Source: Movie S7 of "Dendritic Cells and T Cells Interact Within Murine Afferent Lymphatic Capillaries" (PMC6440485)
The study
The authors use intravital microscopy in the inflamed ear skin of living mice to follow the behaviour of dendritic cells (DCs) and T cells in lymphatic capillaries, the small vessels that drain tissue towards lymph nodes.

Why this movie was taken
It films the mouse's own DCs rather than transferred ones. Prox1-Orange×CD11c-YFP mice received CD4+ T cells from hCD2-DsRed×OTII mice (specific for an ovalbumin peptide), were immunized with ovalbumin a day later, and had ovalbumin injected into the ears 4-7 days after that to elicit a delayed-type hypersensitivity response; imaging was two days after this challenge. On-screen labels: DCs yellow (YFP), T cells pink (DsRed), lymphatics red (Prox1-Orange). Faint blue-grey patches are not identified. Views are 3D reconstructions of Z-stacks, 30 s apart, played at 10 frames/s (300× accelerated). A clock (h:mm:ss) is printed; the last frame reads 0:44:30. Scale bar 30 µm. The file opens with a title card and may hold more than one clip (the caption says "movies").

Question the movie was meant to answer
How do endogenous DCs and ovalbumin-specific T cells behave in and around lymphatic capillaries, and relative to one another, over the imaging period?

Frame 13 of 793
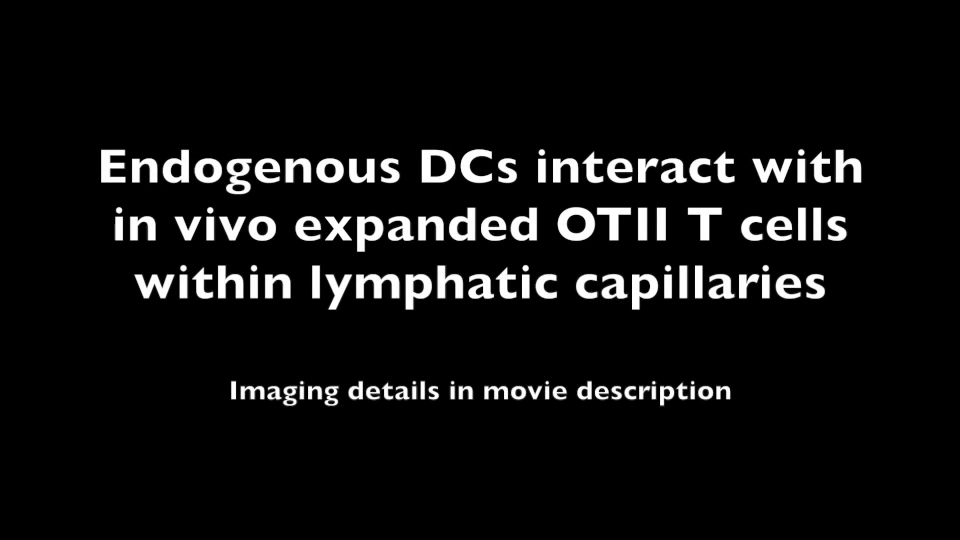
The system is the drainage route of inflamed mouse ear skin. Blind-ended lymphatic capillaries, marked here by Prox1-Orange, are built from endothelial cells joined by discontinuous, button-like junctions. From other work, DCs that have taken up antigen follow CCL21 to these vessels, squeeze through the flaps between junctions, and then crawl along the inner wall, because flow in capillaries is too slow to carry them off; they are swept along passively only in the downstream collectors. Effector and memory CD4+ T cells also leave skin by this route.

In this mouse, DsRed OTII T cells recognise an ovalbumin peptide on MHC class II. Immunization should have expanded them, and the ear challenge two days earlier should have drawn them into the skin, where CD11c-YFP DCs can present the same peptide. CD11c-YFP may also mark some macrophages. The movie asks whether the two cell types meet inside the capillary, and whether T cells slow or stay beside DCs, as antigen recognition would predict, or merely pass them in a narrow channel.

No tissue is visible yet: this frame is a title card. Its statement that DCs and T cells interact within capillaries is the authors' conclusion, still to be tested against the cells.

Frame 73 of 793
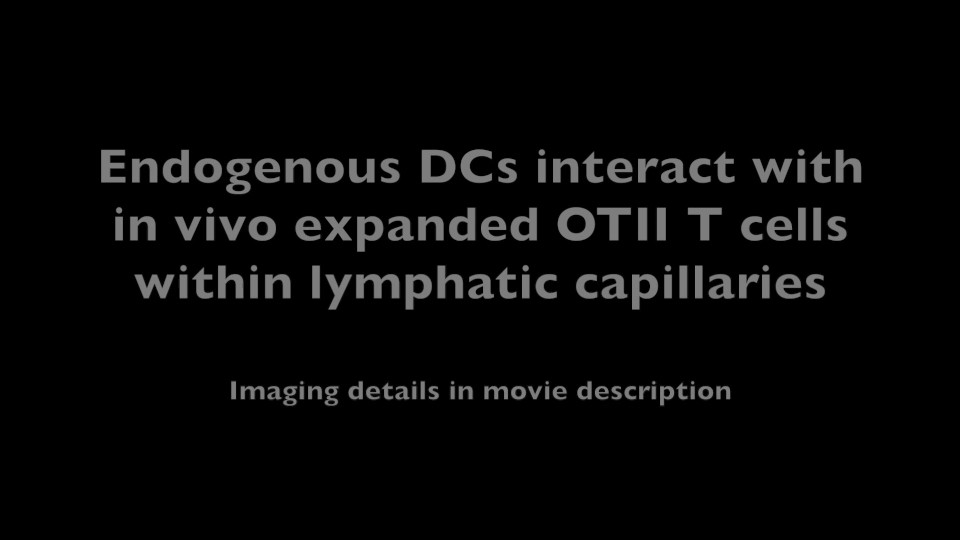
No capillary, DC or T cell has come into view yet; the title card is only fading out, so this interval says nothing about how the cells behave and leaves the question open.

When the tissue appears, the useful evidence will be whether a CD11c-YFP cell and a DsRed T cell lie inside the Prox1-Orange wall in depth as well as in outline, since a cell lying over or under the vessel can look as if it is inside. Contact time matters next. From work in lymph nodes and inflamed tissue, T cells that recognise antigen on a DC slow down and stay for many minutes or return repeatedly, whereas a T cell crawling past usually leaves within a few. At 30 s between stacks over about 45 minutes, the movie can separate these behaviours, although contact alone would not prove that the T cell receptor is signalling.

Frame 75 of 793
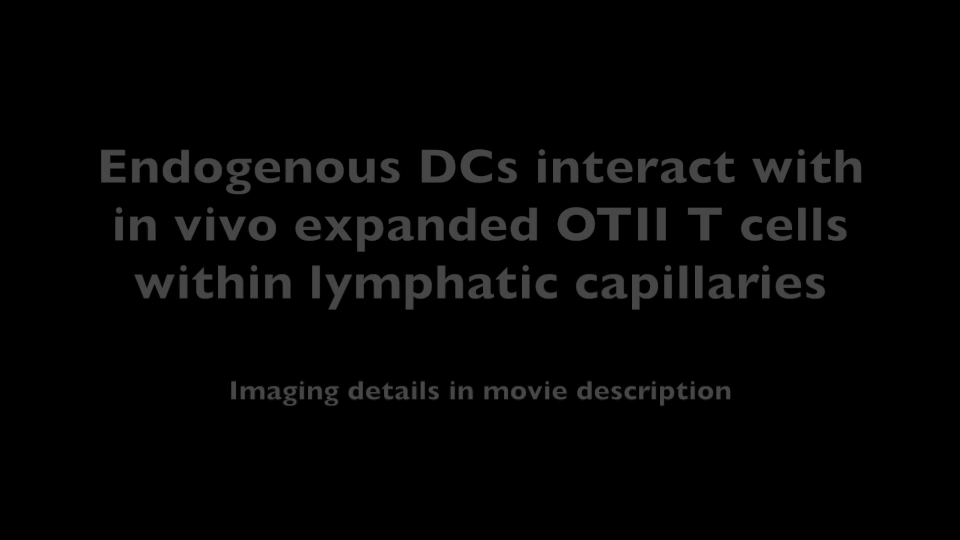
The capillary, DCs and T cells are still out of view: the title card has only faded further, so no time has passed in the tissue and nothing can be added about how the cells behave.

One point will matter for reading the first stack. These CD11c-YFP cells are the mouse's own, so the label marks DCs that stay in the dermis as well as those on their way out, and probably some macrophages. A YFP cell beside the Prox1-Orange wall is therefore not necessarily a migrant. Movement along the vessel, or passage through its wall, would be better evidence that a cell is leaving the skin. Likewise, the DsRed label identifies the transferred OTII cells but does not report whether they are currently recognising peptide.

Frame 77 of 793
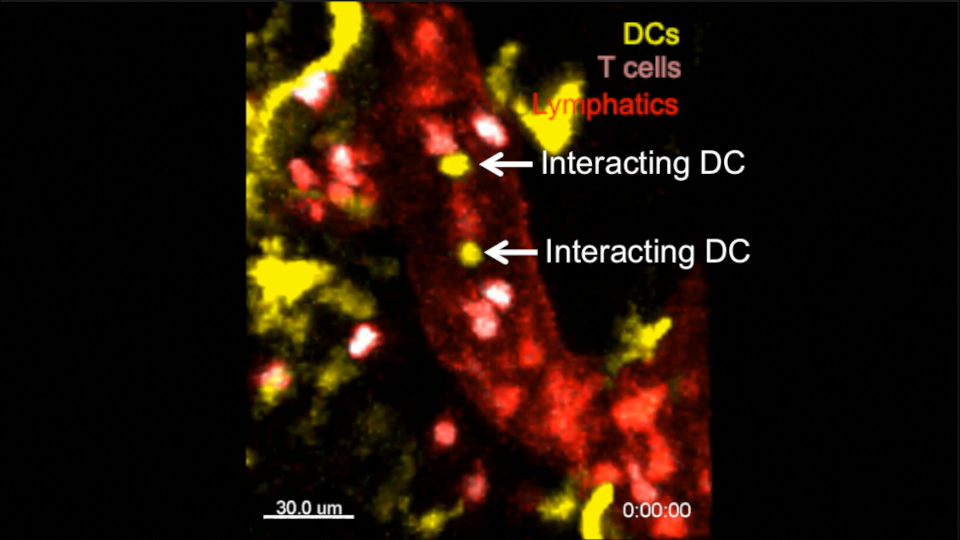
At clock zero, OTII T cells occupy both the dermis and the outline of a lymphatic capillary about 40 µm wide, fitting recruitment by the ovalbumin challenge, with some T cells probably leaving through the vessel. Two CD11c-YFP cells also lie within the Prox1-Orange outline. The upper one abuts a T cell; the lower one is still several micrometres from the nearest bright T cell pair. "Interacting" is therefore the authors' label for what follows, and this projection cannot exclude cells lying above or below the lumen.

Both YFP cells are compact and rounded, under about 10 µm across, whereas much of the YFP signal outside is larger and irregular. They may be between bouts of crawling, since DCs moving inside capillaries are usually elongated, or their thin processes may be too dim to see. The long, smooth, curved strands in the same channel could be autofluorescent hair. Dimmer patches in the vessel could be endothelium or T cells, as DsRed and Orange emission overlap.

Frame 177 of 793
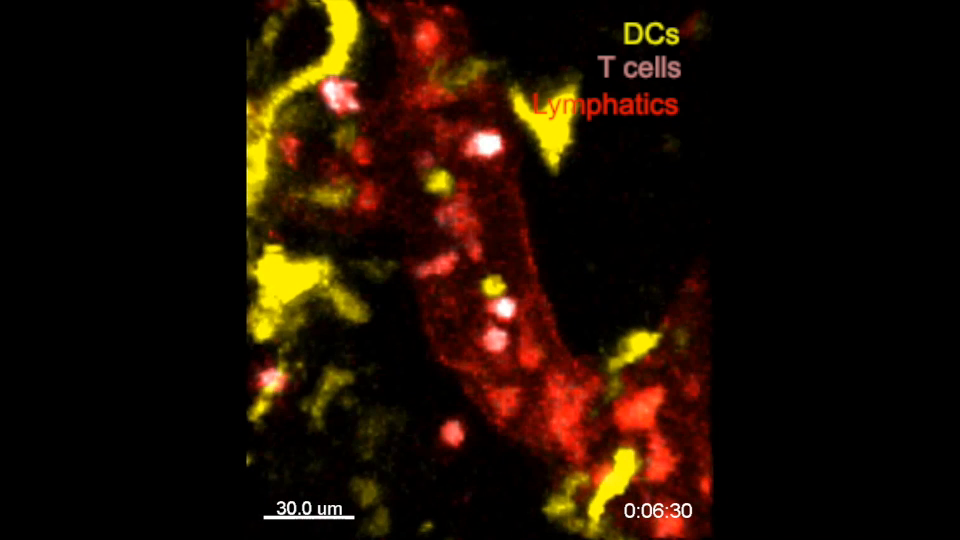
The lower intravascular DC crawls up to an OTII T cell pair and stays. Their centres are about 17 µm apart at the start, 12 µm at 1 minute and 7-9 µm from 2 minutes onward, so contact is made by about 2 minutes. The authors' label now fits this cell, though a few minutes' contact cannot distinguish antigen recognition from a collision. The upper DC instead touches and leaves: it draws away from its T cell within the first minute, meets a T cell again near 3:30 and 5:00 for a minute or less each time, and is alone by 6:00.

Both DCs end up displaced the same way along the capillary, about 14 and 8 µm, while the endothelial patches stay fixed, so this is crawling rather than tissue drift. The upper DC wanders on the way, and both stay rounded as they move.

Dermal T cells are more restless, elongating and leaving their cluster. One stretches out beside the capillary at 4:00, straddles the wall at 4:30 and lies within the outline by 5:30. This looks like entry through the wall in about a minute, although the projection cannot exclude passage above or below the vessel. The elongated cell just inside the outline at 6:30 is a different T cell that was already there.

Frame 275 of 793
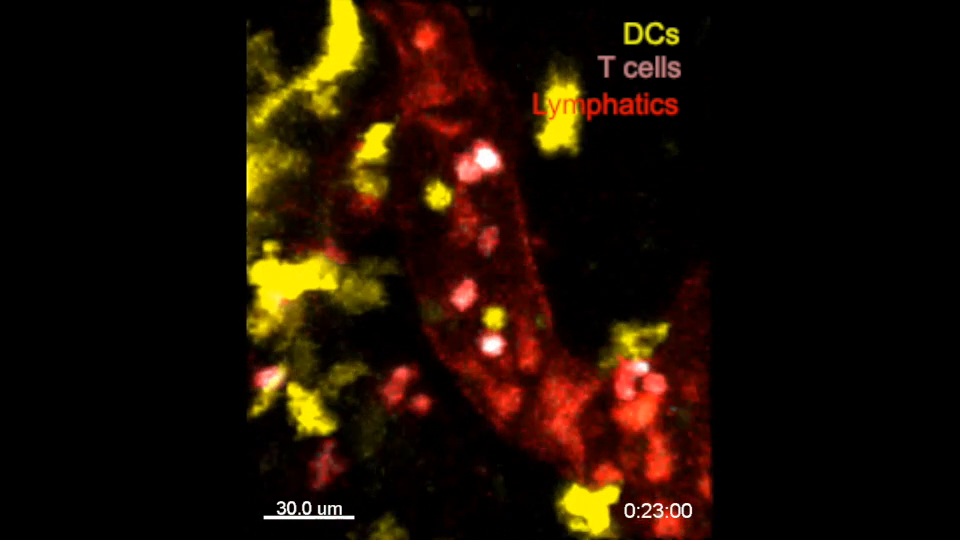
The lower intravascular DC and its brightest OTII T cell form a lasting but not unbroken pair. Their centres stay mostly 7-10 µm apart from 6:30 to 23:00, but the T cell steps away to about 14 µm at 9:30 and is back in contact by 10:30. Otherwise it shifts around the DC, and together they move only about 10 µm along the capillary. This outlasts a passing collision and fits antigen-dependent retention, though signalling is untested.

The former T cell neighbour appears to leave the vessel. It reaches the side wall by 9:30, pushes beyond the outline at 11:00, straddles it at 11:30 and is in the dermis by 12:30, its tail still pointing back at the wall. That shape favours outward transmigration, so a T cell inside a capillary is not yet committed to leaving the skin.

A bright T cell near the upper DC argues for caution: it barely moves and stays beside another T cell from about 9:30, mostly without DC contact, so slow movement need not require a DC. The upper DC crawls into a dimmer side branch by about 11:30 and returns, as in the partly directed crawling known from other work (PMC8161367).

Outside, an elongated T cell travels about 40 µm along the capillary wall in three minutes, and by 23:00 it has joined T cells gathering beside a YFP cell at the adjoining lymphatic.

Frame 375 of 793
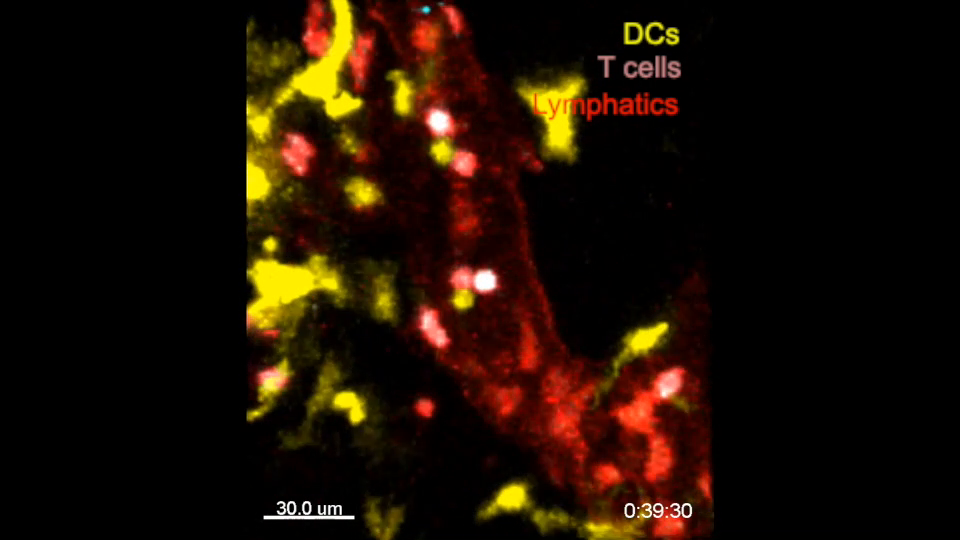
Both intravascular DCs now keep OTII T cells close, which strengthens the case for sustained interaction. The lower DC still has its bright T cell 7-12 µm away after some 37 minutes. By 28:30 that T cell has moved to the DC's opposite side, and by about 32:30 a second has joined, so the contact is a mobile association rather than a fixed synapse.

The upper DC, solitary at 23:00, reaches a T cell by 24:00 and stays against it until about 31:30. It parts to about 14 µm at 34:00, then reverses, rejoins the same T cell at 34:30, slides across it and travels some 29 µm in all by 39:30 to lie between it and a second T cell. The lower DC moves only about 10 µm meanwhile, so active crawling explains this better than drift or flow. Such repeated contact fits antigen scanning, though confinement could also promote re-encounters.

Another T cell appears to leave through the wall. It is within the outline at 23:00, passes the upper T cell pair, reaches the side wall at 26:00, straddles it at 27:00 to 27:30 and is outside by 28:30, then rests against the outer surface. The cluster in the adjoining lymphatic disperses by 26:00. An elongated T cell at the opposite edge at 39:30 was already within the outline by 37:30 and crept along it, so it is not a new entry from the adjacent dermis.

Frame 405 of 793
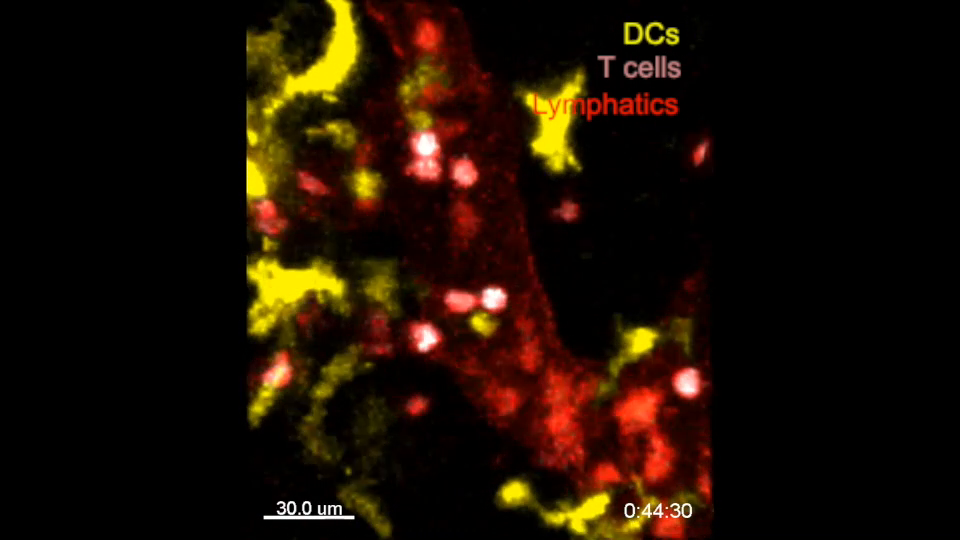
The lower intravascular DC and its two OTII T cells now travel as a loose trio. The DC advances about 9 µm along the capillary in five minutes, the T cells follow about 6 µm, and the brighter T cell stays 7-9 µm away, centre to centre. Apart from one short gap, that pairing has lasted some 40 minutes. Such retention fits antigen recognition, but adhesion to the same patch of wall could also keep slow cells together.

The upper DC exchanges partners. It sits between two T cells until about 41:00, then leaves one and slides around the other, ending on its far side about 12 µm further along the course it took when it last reversed. Another T cell appears at 44:00 and joins that partner, its origin unresolved. Opposing movements by the two DCs again favour crawling over flow.

The T cell at the capillary edge alternates between rounded and elongated without clearly crossing in either direction. On the opposite side, a T cell lying on the outer surface, probably the one that came out earlier, moves about 20 µm off into the dermis.

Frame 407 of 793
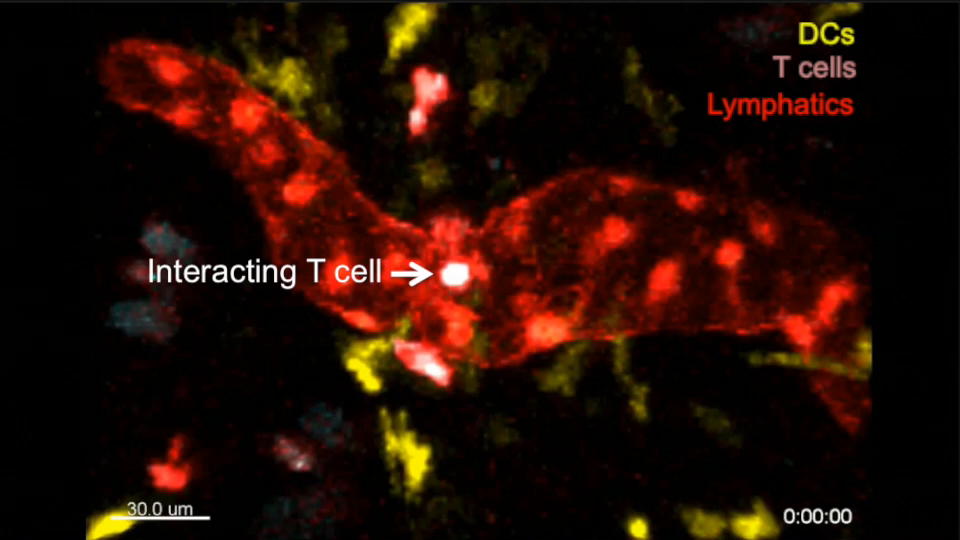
The clock returns to zero on a different capillary, so none of the cells tracked earlier continue here and this is an independent test of the DC-T cell association. The Prox1-Orange vessel has a rounded tip consistent with a blind-ended initial capillary, about 20 µm wide and broadening to roughly 45 µm. Bright patches spaced along its wall are probably the thick, nucleus-containing parts of endothelial cells, which makes endothelium the likelier source of many similar patches in the first vessel.

One compact OTII T cell, about 8 µm across, lies within the outline and is named "interacting", but no bright CD11c-YFP cell touches it. Only faint YFP signal lies about 10 µm away, possibly a dim or deeper DC, so its partner is not yet established. Outside, an elongated T cell, about 20 µm long, lies against the wall beside YFP cells. That shape suggests crawling, and it could be preparing to enter, leaving, or patrolling the perilymphatic dermis.

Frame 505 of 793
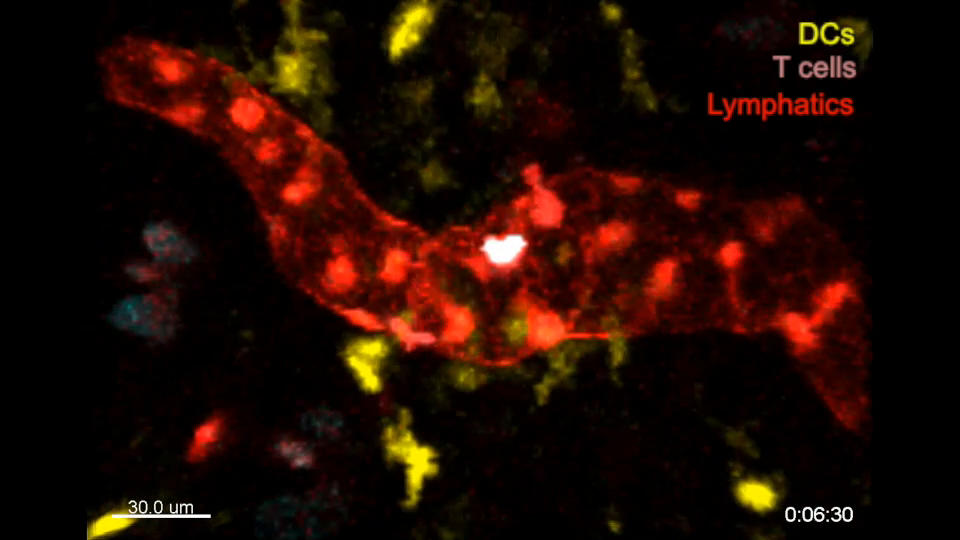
The named OTII T cell switches from arrest to crawling. It stays rounded and within about 3 µm of its starting point for four minutes, then stretches and travels roughly 14 µm toward the wider part of the capillary by 6:30. No clear DC holds it: the dim YFP signals within the outline now lie about 20 µm away or more, so the pause could reflect adhesion to endothelium as easily as antigen contact.

T cell traffic is brisk at the nearby wall, and it runs both ways. A T cell straddling the vessel edge at the start pulls clear into the dermis by 1:30, so it may have been leaving. The same cell or another then turns back: it points a process at the wall at 4:00, touches it by 5:30, is pinched into an hourglass across it at 6:00 and has its body within the outline at 6:30 with only a narrow tail outside. That sequence is what squeezing inward between endothelial flaps should look like, although depth is not resolved. On the opposite side, the elongated T cell dwindles and disappears by about 4:00; another emerges beside the YFP cell at 5:00 and overlaps the vessel margin by 6:30.

Most patches along the vessel stay fixed, supporting their reading as endothelium.

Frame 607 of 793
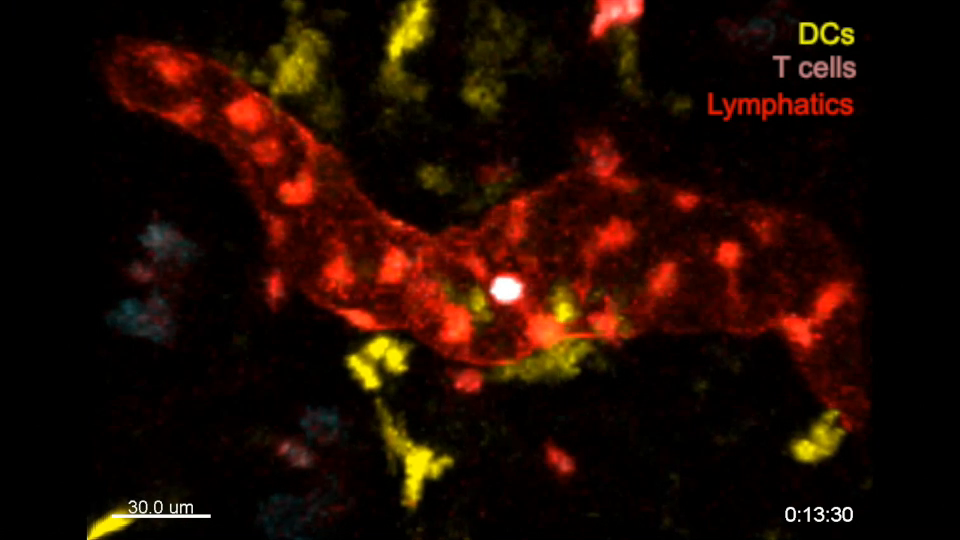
The named OTII T cell arrests again, now between two CD11c-YFP cells, so a DC becomes a plausible reason for its stop. It crosses about 9 µm toward the far wall by 9:00, then rounds up and shifts only about 5 µm by 13:30. One dim YFP cell is then about 9 µm away, centre to centre, and the other about 19 µm, with no clear contact to either.

The farther one is the DC the authors mark as entering. From about 11:30 it becomes a compact, brightening body within the outline, close to YFP signal spread along the outer wall. This fits squeezing in between endothelial flaps, but the crossing is not shown, and a dim YFP body already lay within the outline nearby at 6:30, so it could be a cell coming into better view.

T cells cross more visibly. The one that had just pushed through the wall crawls some 20 µm inward, brushes the named cell at 8:00 to 9:00, then heads for a wider stretch of the same wall, reaches it at 11:30 and lies just outside by 13:30. A second slips within the opposite margin by 8:00, lingers about 15 µm in and is at or beyond the wall again by 12:30. A third straddles the wall beside the entering DC at 13:00 and is within the outline at 13:30. Depth is unresolved, but the shapes suggest brief visits of about five minutes rather than one-way drainage.

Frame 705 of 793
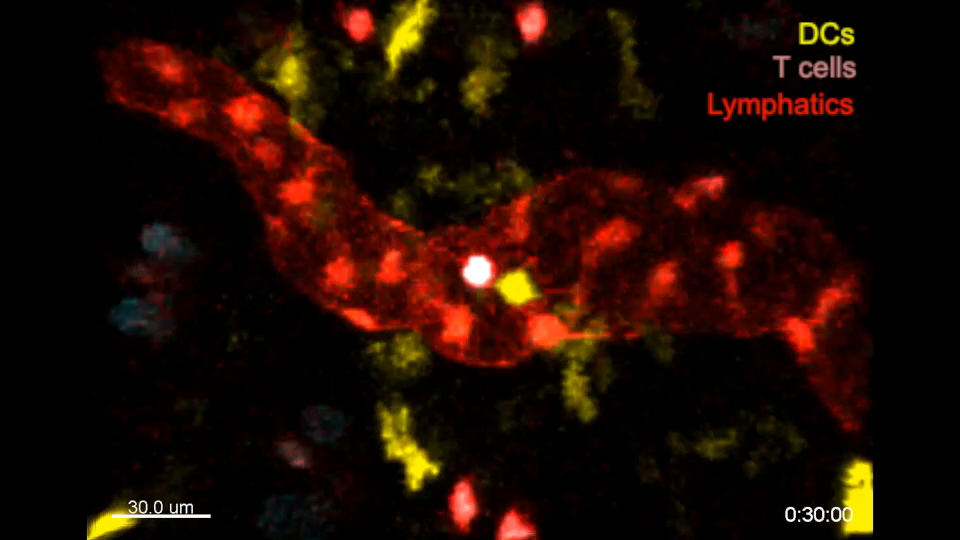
The named OTII T cell now gains a DC partner, and the DC does the approaching. The T cell is already confined to a patch about 10 µm wide, wriggling but not leaving, when the authors' "entering" DC, after sliding along the side wall, leaves it at about 17:30, crawls some 25 µm and reaches contact by 22:00. The cells stay mostly 8-11 µm apart, centre to centre, through 28:00, separate slightly at 28:30, touch again at 29:00 to 29:30, and lie about 13 µm apart with a slight gap at 30:00. Such contact fits scanning or early recognition, but the T cell's confinement preceded it, so this DC did not start the pause; the dim YFP cell close by might have.

The DC travels as a compact, increasingly bright body, probably partly because it rises into better focus. YFP signal at the outer wall persists after it departs, so that signal was probably another DC rather than the entering cell's rear. The dim intravascular YFP cell fades without clear contact with the T cell.

A T cell that has just crossed the wall passes close by the DC at 14:00 to 14:30, reaches the named T cell by about 15:00 and then fades from view, probably into deeper planes. Another probes the narrower part of the vessel from about 25:00 to 28:30 without clearly entering.

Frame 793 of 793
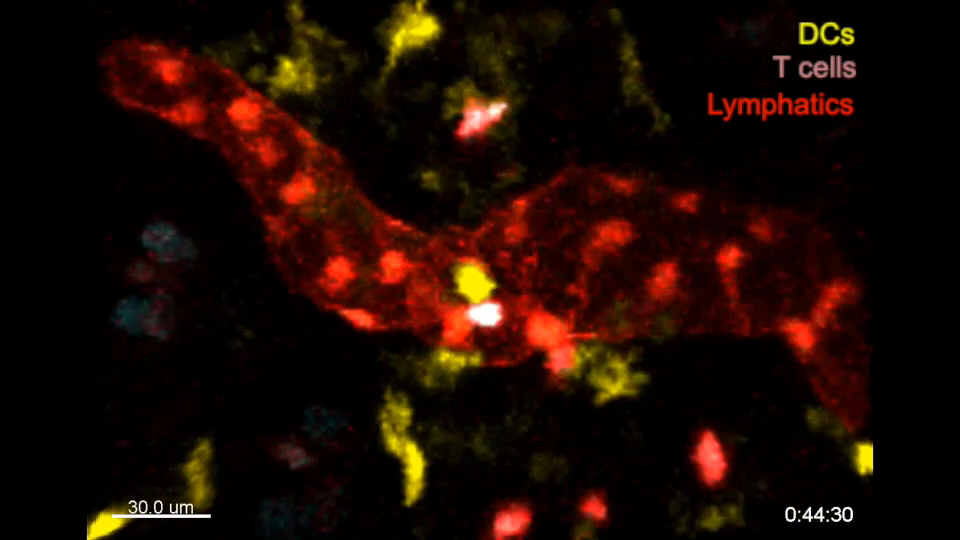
The named OTII T cell and its DC now behave as a lasting but mobile pair, which extends the earlier contact to about 22 minutes of association. The T cell jumps from one side of the DC to the other at 31:30, presses against it through 37:30, then works around its flank and loosens its hold from 38:00. The gap widens to about 17 µm, centre to centre, by 42:00. At 42:30 the DC and the T cell stretch toward each other, and the T cell crawls some 15 µm back to contact by 44:30. The DC shifts far less, so crawling explains this better than flow.

Roaming over the DC and returning resembles the first vessel's pairs and fits antigen scanning or short-lived, kinapse-like recognition. Chemokine cues or confinement could also promote reunion; without a non-specific T cell control, antigen dependence remains open.

Outside, T cells probe both walls. One, branched over the margin at 40:00, has turned back into the dermis by 42:00; another ends against the opposite wall. Unlike the earlier crossings in this vessel, neither is seen to go in. A branched YFP cell stays beside that wall, probably a resident DC or macrophage.

